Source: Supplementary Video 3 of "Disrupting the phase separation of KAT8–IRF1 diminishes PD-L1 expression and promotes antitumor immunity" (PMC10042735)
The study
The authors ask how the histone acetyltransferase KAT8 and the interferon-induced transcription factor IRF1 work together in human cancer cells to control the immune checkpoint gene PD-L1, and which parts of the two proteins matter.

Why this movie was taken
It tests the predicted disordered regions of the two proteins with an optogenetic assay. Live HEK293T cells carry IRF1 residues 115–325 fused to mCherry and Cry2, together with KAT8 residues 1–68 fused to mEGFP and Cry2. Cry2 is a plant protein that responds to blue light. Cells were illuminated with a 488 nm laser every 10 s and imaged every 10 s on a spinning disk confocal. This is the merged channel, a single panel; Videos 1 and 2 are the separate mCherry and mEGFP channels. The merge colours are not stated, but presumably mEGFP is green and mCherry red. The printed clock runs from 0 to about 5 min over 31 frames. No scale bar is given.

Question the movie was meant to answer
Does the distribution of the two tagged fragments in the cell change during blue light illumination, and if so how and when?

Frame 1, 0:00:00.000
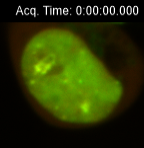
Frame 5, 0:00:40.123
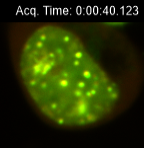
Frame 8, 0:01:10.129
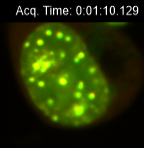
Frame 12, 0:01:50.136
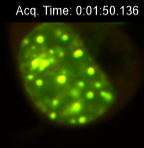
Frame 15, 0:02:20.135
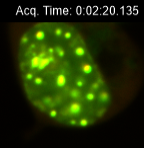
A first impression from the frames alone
A looped, filigree-like structure enriched in both fragments before the main response fills in to thick lobes but never rounds. At 0:00 the patch shows strands and an open loop. By about 0:40 the loop has filled in, and from about 2:20 onward there are two thick elongated lobes, later with a bud, while droplets formed nearby are round. Light-activated fragments therefore seem to coat an existing scaffold and then coarsen on it without minimising surface. Wetting of a fixed nuclear structure (perinucleolar body, speckle-like body or envelope fold) would explain this better than a free liquid. A gel formed by earlier light exposure is the main alternative. The shape history is seen; the scaffold is inferred.

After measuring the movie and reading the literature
Early nuclear patch stays lobed as droplets fuse
In the one cell filmed, a patch already rich in both protein fragments in the first frame brightened under blue light and kept a two-lobed outline for five minutes, although one lobe slowly rounded and nearby droplets mostly fused faster.

The tests that would name a mechanism (a nuclear marker, FRAP, dark recovery, depth) cannot be run here, and several measurements went against the first reading. What follows is one patch in one cell; Videos 1 and 2 are the same cell.

What is seen. Before most droplets appear, the nucleus holds an irregular body rich in both fragments beside a dark pocket. At frame 1 it stands over four pixel standard deviations above nucleoplasm in each channel. Under pulsed blue light it brightens from 1.85 to about 4 times nucleoplasm in mCherry. Its outline stays two-lobed: aspect ratio 0.66 at the start, 0.44 at five minutes. The right lobe has a median aspect of 0.66, against 0.90 for other droplets measured in the same way. Red is almost unclipped and shows the same shape.

What fails. The left lobe does round, slowly, from 0.64-0.72 in the first two minutes to 0.92-0.96 in four of the last five frames. The loop has not filled in by 0:40. Strands do not grow into lobes: half-maximum area is about constant and two lobes are distinct by 0:20. The droplet comparison is mixed: two elongated droplets became round, one in about 30 s and one in about a minute, but two others had not by the last frame scored. A second early body did not keep its form; a round droplet replaced it between 3:20 and 3:30. The pocket fades and the patch shifts, so the focal plane may have changed.

What it may mean. Material held on a pre-existing structure (about 40%) and a viscous or gel-like assembly (about 40%) are equally good. For the first: early presence, constant area, and a mottled look of IRF1 115-325 alone (weak). For the second: slow rounding, gel-like Cry2-FUS, undocumented light before frame 1, and irregular, less mobile K78R clusters in the same paper. Overlap in depth is about 15%.

The paper shows the patch at preactivation in Fig. 3h, the only figure of this assay, and never mentions it. Non-liquid Cry2 clusters are known. What remains is small: an early lobed body and liquid-like droplets of the same fragments together in one nucleus, and a caution that not all signal at the first frame is diffuse.

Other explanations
1. Viscous, gel-like or aggregated assembly of the overexpressed Cry2 fusions, formed before the movie or during focusing (about 40%, not separable from the lead). For: slow rounding of the left lobe; Cry2-FUS forms gel-like clusters; the paper finds large irregular clusters with lower FRAP recovery for IRF1 K78R, and the 115-325 fragment lacks K78 (inference; full-length context differs). Prior light exposure is not described; Fig. 3h calls the first time point 'Light off, preactivation'. Against: recruits material at constant area; right lobe does not round.
2. Separate droplets or lobes overlapping in depth, or an envelope fold (about 15%). For: no z-stack, plane likely changes, and a droplet pair elsewhere also stayed elongated in f25-f29. Against: strands resolved at frame 1 before most droplets.
3. Clipping or bleed-through as the cause of shape (under 5%): unsaturated red shows it. The mEGFP file carries a faint scaled red image (r=0.999), but its green plane differs and shows the patch.

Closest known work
Nearest: PMC11018775 (passages opened): optoFUS, a Cry2 fusion, forms solid-like gel clusters, citing the original optoDroplet paper. Same tool and non-liquid outcome; different IDR. Left as new here: an early, two-lobed body and liquid-like droplets of the same two fragments in one nucleus, one cell. 
PMC10042735 (opened, source): irregular, less dynamic KAT8-IRF1 K78R clusters; full-length mutant, no light, 143B cells. 
PMC9233711 (passages opened): optogenetic WASP droplets fuse and cluster with SRSF2 and nascent RNA; markers used, no persistent lobed seed in passages read. 
PMC8865655 (passages opened): METTL3 layered around nuclear speckles and light-induced Cry2-METTL3 condensates. 
PMC12254321 (one passage opened): chromatin mesh affects growth and size of light-made condensates. 
PMC11413390 (passages opened): its light tool controls nuclear entry; distantly related. 
PMC9457612 (abstract only): condensate nucleated on the centrosome.

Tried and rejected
Saturation as cause of shape: rejected with red. Loop closure by 0:40: not found. Area growth: not found. Both lobes staying elongated: came out against for the left lobe. All droplet pairs relaxing in 30 s: came out against. Second early body as a repeat: came out against; its tracker sometimes locked on a neighbour, so only clean frames were used. Lobes were split by watershed, which itself affects lobe shape. Late nuclear area and orientation are unreliable. Ten searches found no report of this patch; several were off-topic. Not possible: marker, FRAP, dark recovery, z-stack.

